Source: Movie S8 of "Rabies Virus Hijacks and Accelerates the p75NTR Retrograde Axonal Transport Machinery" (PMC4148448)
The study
The authors grow dorsal root ganglion (DRG) explants from E12.5–13.5 mouse embryos in microfluidic chambers. Axons extend through narrow grooves into a separate distal compartment. Fluorescent virus is added only there, and particles are filmed in the axons in the grooves.

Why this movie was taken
It is part of the comparison of virus particles with and without the neurotrophin receptor p75NTR. Green: rabies virus with EGFP fused to its phosphoprotein P. Red: p75NTR, labelled with a fluorescent antibody to its extracellular part; green and red overlap appears yellow. Explants were starved of trophic factors for two hours before virus was added; imaging began about 1–2 h after addition. Single panel, spinning disc confocal, 60× lens, one frame every 2 s, clock in min:s (00:00 to 06:38). The two colours are taken 100–400 ms apart. A groove typically holds 2–5 axons. Filled and outlined arrowheads are the authors' marks on selected virus particles. No scale bar; which side faces the cell body is not stated.

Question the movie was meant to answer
How do virus particles move along the axon, and does their movement differ with and without p75NTR signal?

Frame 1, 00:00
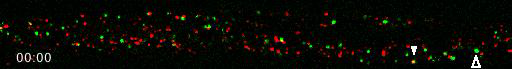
Sensory axons from DRG neurons run through this groove, probably several side by side, and carry cargo between their distal ends and cell bodies too far away to supply them by diffusion. Each axon holds microtubules oriented plus-end outward; in axons generally, dynein hauls endosomes toward the cell body and kinesins move cargo outward. p75NTR binds neurotrophins at the axon surface and, after internalization, can travel retrogradely in signalling endosomes (PMC6465280). Rabies glycoprotein also binds p75NTR, so the virus could board this route, though it can use other receptors (PMC6070286). The comparison here is whether particles travelling with p75NTR move differently from those without it.

One to two hours after distal infection, P-EGFP-labelled virus is already scattered along the axons in the groove, as discrete spots consistent with particles or small clusters. Antibody-labelled p75NTR is also punctate, suggesting endosomes or surface clusters, which this view cannot separate. Most virus spots lack receptor signal, but roughly a fifth to a third coincide with p75NTR, about three times what chance placement would give. They include the particle at the filled arrowhead, while the one at the outlined arrowhead lacks detectable p75NTR. Some overlaps are still accidental in such crowded axons; sustained co-movement would be stronger evidence of shared cargo. A single frame cannot show which particles are being transported, or in which direction.

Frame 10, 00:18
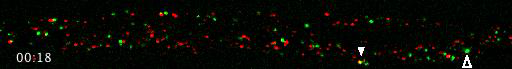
Several virus particles are now travelling the same way along the axons, probably toward the cell bodies, since virus was added only distally; dynein on endosomes is the likely motor. The filled-arrowhead particle lingers for about 4 s, then runs away from the outlined one at uneven speed. Its p75NTR signal stays with it throughout, making shared cargo much more likely than chance overlap.

In another axon, a virus–p75NTR pair runs without an obvious stop, covering over twice that distance. Its slight colour offset fits fast cargo imaged sequentially.

The outlined particle stays put until about 00:12, then edges in the same direction. A p75NTR spot overlaps it briefly at 00:04 but does not stay with it. Another particle lacking clear p75NTR moves steadily but more slowly, so detectable receptor is not required for transport. Other particles stay parked, perhaps tethered, still at the surface or awaiting motor engagement. A few tracks cannot establish a general speed difference.

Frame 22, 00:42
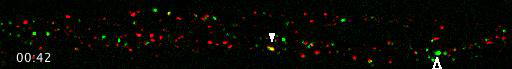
Dynein probably still pulls both marked virus cargoes the same way, but the one carrying p75NTR gains ground: it covers about three times the distance of the outlined particle. The filled-arrowhead particle runs fast until about 00:30, nearly halts until 00:34, then resumes at less than half its earlier speed. p75NTR stays with it throughout, strengthening the shared-endosome reading. Receptor association therefore does not prevent pauses, which may reflect motor detachment, a microtubule end or crowding.

The outlined particle, still without lasting p75NTR signal, makes a short step, nearly stalls from about 00:26 to 00:34, then advances again. Another virus–p75NTR pair catches up from behind and slows beside it by 00:34, after which it can no longer be followed separately, so any overlap there need not be binding.

In a neighbouring track, a particle lacking clear p75NTR lingers, then advances in bursts. Elsewhere, parked particles barely move, and one stays put as the filled particle passes, so local transport is available without every virus being engaged.

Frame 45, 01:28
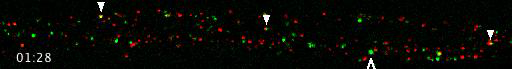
The axons keep carrying virus the same way, and a second virus–p75NTR pair, marked from 00:52, now strengthens the contrast. The first pair stands almost still until about 00:48, then runs unevenly, fastest between 00:54 and 01:00 and pausing again near 01:22–01:24. It covers about 2.6 times the outlined particle's distance over the interval; the second pair covers a similar multiple from 00:52, slowing toward the end. Receptor signal stays with both, its slight offset during fast runs fitting sequential imaging. Near 00:50 two receptor–virus pairs lie close together, so the first pair's identity there rests partly on the authors' mark.

The outlined particle nearly stalls around 01:00, then resumes, still without lasting p75NTR. Its cargo may engage fewer active dyneins or detach more often, or its axon may differ.

Several viruses remain parked while marked pairs pass nearby. p75NTR briefly overlaps some of them without setting them moving, so transient proximity is not sufficient for transport. A third marked pair has just appeared behind the others.

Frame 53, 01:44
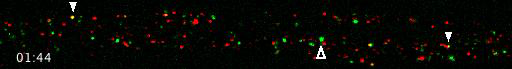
Over these 16 s the ranking of the marked cargoes changes: the outlined virus, still without lasting p75NTR, travels nearly twice as far as the leading virus–p75NTR pair and slightly farther than the third. It barely moves until 01:30, runs fastest around 01:34–01:36, then continues more slowly. p75NTR spots lie beside it at 01:38 and 01:44 but do not clearly stay with it. Its machinery can therefore sustain a quick run, so its earlier slowness was not a fixed limit; it may have gained active dyneins or passed an obstacle.

The receptor-associated cargoes run intermittently. The leading pair stalls from about 01:34 to 01:40, and the third moves in bursts separated by near-stops. The second starts slowly, then runs fast to 01:36; by the authors' marks it has barely moved by 01:40, but its signal is faint and it cannot be followed further. An unmarked virus–p75NTR pair appears to travel farthest of all, so p75NTR association still accompanies some of the best runs without guaranteeing speed at every moment. Parked viruses remain in place nearby.

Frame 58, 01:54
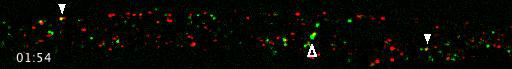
Virus traffic stays mostly in the presumed retrograde direction, but cargoes carrying p75NTR now differ widely among themselves. An unmarked virus–p75NTR pair runs about six times as far as the outlined virus, with a brief slowdown near 01:50–01:52. Its two signals separate slightly during fast movement and overlap when it slows, supporting shared cargo imaged sequentially. By 01:54 it has caught up with the outlined virus, so their contact may be only passing and does not show that this virus gained p75NTR.

The outlined virus creeps without stopping for long, and the leading receptor-associated pair gains only slightly more distance. The third pair runs until 01:48, then nearly stalls, consistent with intermittent motor engagement.

Beside the outlined virus, another particle without clear p75NTR appears to move the opposite way until about 01:50, then almost stops. Kinesin may be pulling it outward, so transport probably is not exclusively retrograde. Parked viruses remain, one despite transient p75NTR overlap.

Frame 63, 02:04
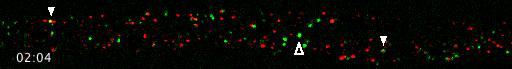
Dynein probably keeps one virus–p75NTR cargo moving almost without interruption: the unmarked pair that had caught the outlined virus separates from it by 01:56 and runs on at a nearly constant speed, covering roughly five times its distance. The outlined virus shows no p75NTR afterwards, so their contact was only a passing one, with no sign of receptor transfer. It creeps in short steps with a halt from 01:58 to 02:00.

The other receptor-associated cargoes are less regular. The third pair speeds up, fastest between 01:58 and 02:00, and covers about three times the outlined virus's distance. The leading pair advances until 02:00, stalls, then slips back slightly, perhaps through motor slippage or brief kinesin pull; its net gain is no better than the outlined virus's.

Behind the outlined virus, another virus starts running after 01:56. A p75NTR spot beside it at 01:58 falls progressively behind, arguing against stable shared cargo, so some viruses may move briskly without detectable receptor. Parked viruses remain in place.

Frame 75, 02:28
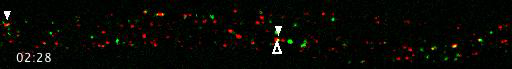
The third virus–p75NTR cargo shifts from a slow phase into fast runs split by a pause, probably as dyneins engage, let go and engage again. It advances modestly until 02:14, is fastest from then until 02:18, almost stops until 02:20, runs again until 02:24, and slows afterwards. It covers nearly five times the outlined virus's distance and draws level with it by 02:28. The two remain slightly apart across the groove, so they may be on different tracks or in neighbouring axons.

On the way, this cargo passes a virus that has only drifted slightly in the opposite direction. The two overlap at 02:24, but that virus stays behind. p75NTR had also overlapped it briefly without starting a run, further evidence that contact alone does not mobilize virus.

The leading pair slips back further until about 02:10, recovers, nearly stalls by 02:20, then runs fast with its receptor signal. This reversal fits kinesin pull or motor slippage. The outlined virus barely moves until 02:16, then creeps steadily, still without lasting p75NTR.

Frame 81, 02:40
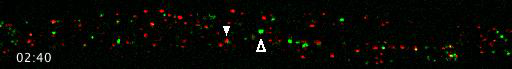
The receptor pathway carries p75NTR with or without detectable virus here, probably by dynein. A bright p75NTR cargo lacking clear virus runs the same way until about 02:34, almost stalls, then moves again. Farther behind, an unmarked virus–p75NTR pair enters a steady run from 02:32, faster on average than either mid-groove marked cargo.

The outlined virus, without lasting p75NTR, keeps pace with the third pair until 02:34, then virtually halts. By the authors' marks, that pair leaps ahead by 02:36 and gains about three times its distance overall. However, another p75NTR spot was already ahead at 02:34, so the leap may partly be a switch between neighbouring cargoes; this comparison is less secure.

The leading pair almost stalls, its signals still together, and is no longer visible by 02:40, probably having left the field. Parked viruses stay put, but one in another track shifts the opposite way in the last 2 s, possibly a brief kinesin-driven step.

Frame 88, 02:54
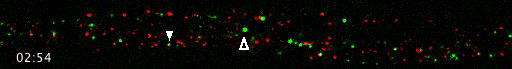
The leading virus–p75NTR cargo keeps running, but its drive weakens, probably as fewer dyneins stay engaged or the track becomes obstructed. It moves fastest until 02:44, then continues at less than half that pace without a clear stop. It still covers over three times the distance of the outlined virus. Its receptor signal is faint, but overlaps tightly as it slows, supporting shared cargo.

The outlined virus, halted at 02:40, advances in two short steps, before 02:44 and after 02:52, separated by a near-stall. A faint p75NTR signal touches its leading edge during the stall but is not evident at 02:54, so stable association is again unsupported.

In a neighbouring track, another virus advances until it meets a nearly stationary p75NTR spot around 02:44, then almost stops beside it; prolonged contact need not produce movement. Behind them, an unmarked virus–p75NTR pair appears to run over twice as fast as the filled-arrowhead cargo from 02:44, though crowding makes its identity tentative. Parked viruses remain in place.

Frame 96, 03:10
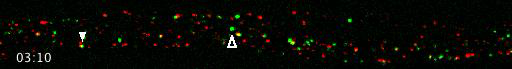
Dynein probably drives the leading virus–p75NTR cargo through another long but interrupted run, while the outlined virus loses its drive or meets an obstacle. The receptor-associated cargo is fastest between 02:56 and 03:02, almost stops until 03:04, then resumes and slows at the end, covering nearly seven times the outlined virus's distance. On the way it passes a parked virus that does not move. The outlined virus makes most of its gain before 02:56, and from about 03:02 it is essentially halted, without lasting p75NTR.

An unmarked virus–p75NTR pair covers almost as much ground as the leader and slows mid-run without a clear stop. By 03:10 it is close to the outlined virus, but this is only proximity so far.

In the neighbouring track, the virus that had stalled beside a p75NTR spot now moves on, about twice as far as the outlined virus, leaving the spot in place. Their contact was therefore not stable shared transport, and a virus without detectable receptor can still advance.

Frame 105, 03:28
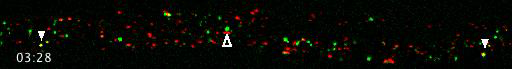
Dynein probably keeps pulling the leading virus–p75NTR cargo, but in distinct fast and slow phases, while the outlined virus barely advances. The leader runs fast until 03:12, creeps until 03:20, then picks up again, with its receptor signal still attached, and covers about eight times the outlined virus's distance. The outlined virus stays almost still until 03:16, edges forward, seems to slip back at 03:24, then recovers. p75NTR spots touch it at times without a lasting pairing, so it may be weakly engaged or held back.

The unmarked virus–p75NTR pair that had come close to the outlined virus passes it by 03:12 without dislodging it. It appears to outrun even the leader, slowing mid-run, though a virus lacking clear p75NTR in an adjacent track makes its identity less certain after 03:16.

A p75NTR-rich cargo halts beside a parked virus around 03:20–03:24, and the virus stays put. Far behind, a newly marked virus–p75NTR pair starts at about twice the leader's current pace.

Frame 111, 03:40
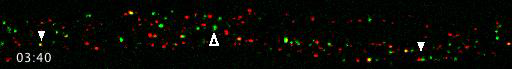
Dynein probably drives the newly marked virus–p75NTR cargo through a fast, uneven run, while the leading receptor-associated cargo comes to a complete halt. The new pair advances in bursts, slowing around 03:34–03:36 and running fastest at the end, and covers about five times the outlined virus's distance. Its receptor signal sits ahead of the virus during fast runs, whereas the halted pair's signals overlap tightly, as expected for shared cargo imaged sequentially. The new pair passes over a parked virus at 03:34 and leaves it in place.

The leader's 12 s stall, with p75NTR still attached, may reflect motor detachment or an obstacle. The outlined virus therefore outpaces it, stepping mainly at 03:34–03:36 and 03:38–03:40; p75NTR touches it at times without lasting.

In another track, an unmarked virus–p75NTR pair leaves a neighbouring virus behind and runs almost three times as far as the outlined one; the neighbour later creeps the same way without lasting receptor signal.

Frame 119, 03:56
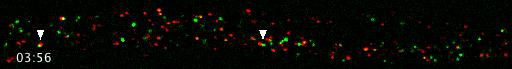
A kinesin probably takes over the outlined virus for a while, or its dynein slips: after a near-standstill it runs backward, away from the presumed cell-body side, until 03:46. It then returns at a similar pace, passing its starting point by 03:50, and almost stalls. p75NTR spots touch it at 03:42 and 03:48 without staying. This is its clearest reversal, so its small net gain reflects opposed movement as well as pauses. It dims from 03:50 and cannot be followed at 03:56, perhaps because it left focus.

The newly marked virus–p75NTR pair shows the contrast: it runs without a visible stop, fastest before 03:42 and then nearly constant, with its receptor signal still slightly ahead. Dynein seems to dominate on this cargo. In another track, an unmarked pair runs the same way at under half that pace.

The leading pair remains halted. A p75NTR spot reaches it around 03:50 without setting it moving. Meanwhile, a virus lacking lasting p75NTR creeps steadily retrograde.

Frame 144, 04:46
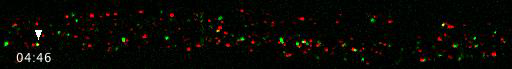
Dynein probably keeps driving the trailing virus–p75NTR cargo, while the leading pair stays arrested. The trailing pair covers nearly the whole remaining length of the groove by 04:30, but in distinct phases: it drops to less than half its pace between about 04:02 and 04:10, is fastest from 04:10 to 04:14, and almost stops around 04:28–04:30 before moving on. Its receptor signal stays with it as it shifts across the groove and back, probably along a curving axon, although its identity during the first oblique stretch rests partly on the authors' mark. It overtakes the leader by about 04:26 at a different position across the groove and is gone by 04:36, probably having left the field.

The leader has now stood almost still for over a minute with p75NTR attached, so receptor association does not ensure continued transport. Continued traffic nearby suggests a local block, tethering or loss of motor engagement rather than general failure. A second, unmarked virus–p75NTR pair also moves on past the leader, at roughly half the runner's pace. The bright parked virus does not move, and the outlined virus can no longer be followed.

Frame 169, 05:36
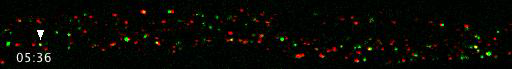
The leading virus–p75NTR cargo remains arrested, now for about two minutes, while dynein probably continues to move other cargo through the groove. Its tiny backward shift falls within that of nearby parked viruses, which drift the same way by differing small amounts, so it is better explained by slight movement of the axons than by kinesin. p75NTR still overlaps it or lies beside it, less clearly toward the end, so having the receptor does not restart it; tethering or persistent motor disengagement remains plausible.

Farther back, a bright unmarked virus–p75NTR pair appears to run retrograde from the start of this interval, shifting across the groove along what is probably a curved axon. It slows to about half its pace after 05:12, and its identity is uncertain by 05:36, when two candidates lie nearby.

Another virus well behind the leader barely moves despite repeated p75NTR overlap. The bright parked virus gains brief overlap around 05:26–05:28 but also stays put. Receptor-associated virus thus includes both long-range runners and cargo that remains stationary.

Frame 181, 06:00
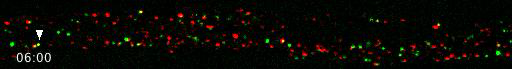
Dynein probably keeps strong receptor traffic moving past the leading virus–p75NTR pair, which stays arrested. The leader only jitters within a few particle widths, with p75NTR still overlapping or touching it.

The two candidates at 05:36 now diverge. One virus–p75NTR pair runs retrograde, fastest before 05:44, appears to slow almost to a stop around 05:54–05:58, and passes the leader across the groove by 06:00, although neighbouring p75NTR cargoes make its identity there less secure. The other advances only about a quarter as far, with small backward steps around 05:40 and 05:48. Opposing motors or motor slippage could explain this, but its signals separate repeatedly, so shared cargo is less secure.

Several bright p75NTR cargoes with little detectable virus also stream retrograde, consistent with a receptor route that works without virus. A mid-groove virus lacking clear p75NTR creeps the same way until about 05:44, then stops as they pass. Another virus–p75NTR pair appears to pause, then speed up after 05:48. It overlaps a parked virus at 05:56 and leaves it behind; that virus then shifts slightly forward, perhaps coincidentally.

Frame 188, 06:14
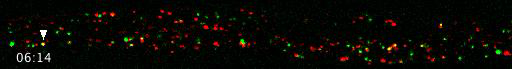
Dynein probably pulls two previously stalled viruses into motion while the leading virus–p75NTR pair remains arrested. The mid-groove virus stays put until a receptor-associated cargo reaches it at about 06:04–06:08, then advances retrograde through 06:14. p75NTR moves close beside or behind it and overlaps it at the end. The timing could reflect capture by, or joining of, a p75NTR endosome, but the cargoes partly separate and their identities could have switched at contact. In another track, a virus stationary until 06:04 runs roughly twice as fast; receptor cargo is nearby, but crowding leaves stable sharing uncertain.

The runner that passed the leader is gone by 06:04, probably out of the field. Farther back, a brighter virus–p75NTR pair overtakes a slower one by 06:12, so receptor association again does not set one speed.

After 06:10 the leader slips back slightly, overlapped by p75NTR, while nearby parked viruses hold still. Field movement explains this poorly; loosened tethering, motor slippage or a weak kinesin pull is more plausible.

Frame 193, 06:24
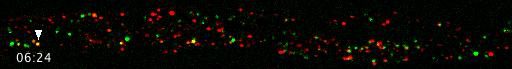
Dynein probably pulls a virus–p75NTR cargo away from the mid-groove virus it overlapped at 06:14. The pair runs retrograde, gradually slows and nearly stalls after 06:22, its two signals overlapping more tightly as it does so. The virus left behind stays put until 06:18, then creeps forward, covering about a fifth of the pair's distance. No p75NTR clearly travels with it, though small receptor spots lie against its leading side from about 06:22. The earlier contact was therefore probably a passing encounter or identity switch, not stable capture by a receptor endosome.

The leading pair, after its backward slip, edges retrograde until 06:18, recoils slightly, then edges forward again. p75NTR separates at 06:16 but is otherwise beside or over it. Nearby parked viruses hold still, favouring weak motor engagement or a loose tether over field movement.

Nearer the presumed distal end, a bright virus makes a quick run between 06:16 and 06:20, then halts. The strong p75NTR cargo behind it lags and does not share the run. Elsewhere, a large p75NTR cargo without clear virus keeps moving retrograde.

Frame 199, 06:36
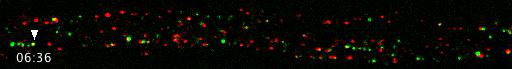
Dynein probably regains the upper hand on the virus–p75NTR pair that had nearly stalled mid-groove. It creeps retrograde until about 06:28, then accelerates unevenly, fastest from 06:32 to 06:34, with p75NTR close by, although crowding makes its identity less secure. The virus it had left behind holds still until 06:32, then advances about a quarter as far without lasting receptor signal.

Near the presumed distal end, the strong p75NTR cargo catches the bright halted virus by 06:30 and stops against it. They stay in contact for 6 s with only a slight shared backward shift; this may be a common obstacle, tether or new association, but receptor contact has not restarted the virus.

In another track, a virus runs until 06:32, halts, and is met by trailing receptor cargo at 06:36. Large p75NTR cargoes without clear virus keep streaming retrograde. The long-arrested leader jitters, then edges retrograde after 06:32, again with p75NTR, suggesting weak motor engagement rather than a restored run.

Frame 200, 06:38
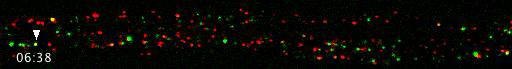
Dynein probably still drives large p75NTR cargoes without clear virus retrograde as the movie ends. Two of them advance quickly and by similar amounts in these last 2 s, leaving the virus cargo near them almost in place. The long-arrested virus–p75NTR leader instead loses its small recent gain, shifting slightly backward with its signals overlapping. This is within its usual jitter, so loose tethering or weak motor engagement remains likelier than a reversal.

Near the presumed distal end, the bright virus and the p75NTR cargo against it shift together slightly retrograde. That modestly supports a physical association or shared tether, but one step is not a run.

Over the whole movie, receptor-associated virus made many of the longest, fastest runs, while the outlined virus without lasting p75NTR mostly crept, paused and once reversed. Yet some p75NTR-associated viruses stalled for minutes and others moved without detectable receptor. p75NTR therefore probably favours efficient transport without being strictly required or sufficient; a general speed difference needs many pooled tracks.

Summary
Sensory axons carry rabies virus and p75NTR along shared microtubule tracks, most of it one way. This is probably toward the cell bodies, since virus was added distally, and dynein is the likely motor. From 00:00 to 01:54 the first marked virus–p75NTR pair travels about twice as far as the outlined virus, which lacks lasting p75NTR. From 01:54 to 03:10 a third marked pair covers about four times its distance, although its identity near 02:36 is less secure. The outlined virus mostly creeps and pauses, runs briefly at 01:30–01:36, reverses at 03:42–03:46, and is lost by 03:56. A later pair covers most of the groove between about 03:24 and 04:30, in fast phases separated by slow ones. The third pair, by contrast, stalls from about 03:26 and only jitters to the end, its receptor still overlapping or close by. Parked viruses stay put as traffic passes, and p75NTR cargoes without clear virus run the same way. Transport therefore probably reflects changing motor engagement, tethering and local obstacles.

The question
The movie answers partly. Virus moves mainly in one direction, in runs broken by slowing, pauses and occasional backward steps. Virus that keeps its p75NTR signal makes many of the longest, fastest runs (00:00–01:54, 02:40–03:26, 03:28–04:30), while the outlined virus lags. Counted over all frames, about 15–25% of virus spots overlap clear p75NTR signal at any moment, roughly three times chance. Only about a fifth of these stay in place over about 8 s, against nearly half of the virus spots without it. Receptor-associated virus is therefore parked less often, not just faster in the few marked cases. The difference is not absolute: the outlined virus outpaces the leading pair at 01:28–01:44, other viruses without clear receptor run, and one pair stays arrested from about 03:26 to 06:38. Only one receptor-negative virus is marked, crowding blurs identities, brief overlap inflates the receptor-positive count, and surface receptor or undetected p75NTR cannot be excluded. More efficient transport with p75NTR is supported, but a difference in running speed itself needs many pooled tracks from several axons.

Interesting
1. A virus–p75NTR cargo stays arrested for about three minutes while others pass (03:26–06:38). It may have lost motor engagement or become tethered. The arrest is clear, the cause is not. Imaging dynein–dynactin, microtubule ends and stationary organelles alongside virus would test this.

2. The outlined virus runs backward and returns (03:42–03:50), and the leading pair slips back at about 02:04–02:10. Kinesin may oppose dynein on both cargo types; intermittent reversals of retrograde endosomes in other sensory axons have been attributed to kinesin (PMC4674899). I am fairly confident of the reversals, but not of the motor. Acute kinesin-1 inhibition with faster imaging could test it.

3. Passing p75NTR cargoes repeatedly touch viruses without lasting capture, as at 01:54–02:04, and the late contact at 06:30–06:38 remains unresolved. Most pairing here may therefore have been set at uptake. It is not the only way, however: in another movie of the same study (Movie S9), a parked virus gains p75NTR, later runs with it, and pauses once it leaves. How often such encounters succeed is unknown, since neighbouring axons can mimic contact. Single-axon, simultaneous two-colour imaging with a pH-sensitive surface label would distinguish chance crossing, surface virus and endosome fusion.

